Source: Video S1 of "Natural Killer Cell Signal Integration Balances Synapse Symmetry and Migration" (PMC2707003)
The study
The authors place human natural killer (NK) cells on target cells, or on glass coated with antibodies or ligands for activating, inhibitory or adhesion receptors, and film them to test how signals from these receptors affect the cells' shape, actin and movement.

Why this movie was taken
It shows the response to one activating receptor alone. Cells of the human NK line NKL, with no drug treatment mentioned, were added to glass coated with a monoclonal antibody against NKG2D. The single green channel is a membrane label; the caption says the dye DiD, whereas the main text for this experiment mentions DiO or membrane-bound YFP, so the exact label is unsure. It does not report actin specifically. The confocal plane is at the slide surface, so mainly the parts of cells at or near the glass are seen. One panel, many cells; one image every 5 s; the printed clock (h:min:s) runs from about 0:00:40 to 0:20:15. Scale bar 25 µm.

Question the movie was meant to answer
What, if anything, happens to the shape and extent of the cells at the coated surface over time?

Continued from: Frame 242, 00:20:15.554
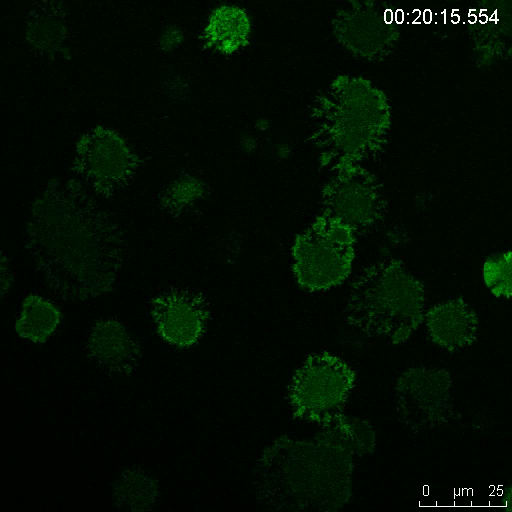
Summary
NKL cells settle onto the NKG2D antibody, test it with small folds or microvilli, and then, after a delay that differs from cell to cell, commit to spreading. At 0:40 they touch as patches mostly 5–8 µm across. From about 1:20 to 8:00, most fill in scattered contacts and widen, often by about 0.1 µm/s per edge, to footprints of roughly 13–30 µm. NKG2D is known to signal through DAP10, PI3K and Grb2-Vav1, and Vav1 activates Rac (PMC9154193), so actin-driven protrusion probably powers this, with membrane folds supplying surface. In a companion movie of one NKL cell with labelled actin on the same antibody, actin-rich strands give way to a widening sheet with a peripheral actin ring.

From about 5:30, early spreaders stop enlarging and trade local advance for withdrawal. Spiky margins begin in two cells at about 8:30, reach the large left-hand cell by 10:50, and affect nearly every older cell by 15:20. By 20:15, many contacts are a continuous core behind anchored fringes: outer reach is largely kept, but the filled sheet has shrunk. The uppermost spreader's filled width falls from about 24 µm at 12:34 to roughly 17 µm. One late cell still spreads between about 16:30 and 20:15.

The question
Most NKL cells that settle on the NKG2D-coated glass change from small, punctate contacts into broad, fairly symmetrical sheets, hold that reach for many minutes, and later become fringed without collapsing or leaving. The movie answers the descriptive question clearly. The frame at 0:40 shows the starting contacts, 3:47 shows ridged, joining and spread cells side by side, 6:19 shows most cells spread, and 12:34 and 20:15 show fringing.

Alone, it does not prove that NKG2D signalling causes spreading, because it contains no control and does not report actin. Other evidence helps: in the companion movie on antibody to the inhibitory receptor NKG2A, one cell's contact area stays nearly constant, whereas the NKG2D cell's more than doubles within four minutes. In separate work, NKL cells formed no actin ring on uncoated or isotype-antibody glass, and excess NKG2D antibody blocked the response (PMC3172219). Simple sticking to antibody is therefore unlikely to be the whole cause.

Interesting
Spikes are left behind by retreating sheets. In the uppermost spreader, short spikes on the left flank lengthen after about 15:10 because the filled edge withdraws about 5 µm while the outermost tips stay in place, so they are probably antibody-held retraction fibres rather than new filopodia. Confidence is fairly high for the geometry, moderate for the cause. Imaging actin and membrane together by TIRF, inhibiting myosin II, or presenting mobile ligand on a bilayer would test this.

A membrane-rich patch a few micrometres across forms inside the bright cell, the uppermost spreader and the cell between them, mainly from about 4:20 to 9:30, then fades as margins begin to fray. NKG2D and lytic granules gather centrally in NKL synapses (PMC3172219), so it may mark vesicles or organelles brought to the contact; a membrane fold is an alternative. The patch is clear, its identity a guess. Labelling granules, Golgi and the microtubule-organising centre would decide.

Not every contact becomes a sheet. The top cell widens to about 14 µm, as much as the smallest spreader, yet stays ridged. The punctate cell near the right edge never secures a contact and travels almost 80 µm in a nearly straight line; dim loose bodies near the centre also move broadly the same way, so carriage by the medium is as likely as crawling. A per-cell signalling threshold is a guess, and poor viability or low NKG2D could also explain the variation. Measuring NKG2D level, viability and calcium in each cell across antibody densities would help.

Final size is not explained by brightness. The widest cells are dim, but the large left-hand one was already as dim when its sheet was small, so brightness more likely reflects label loading than stretched membrane.

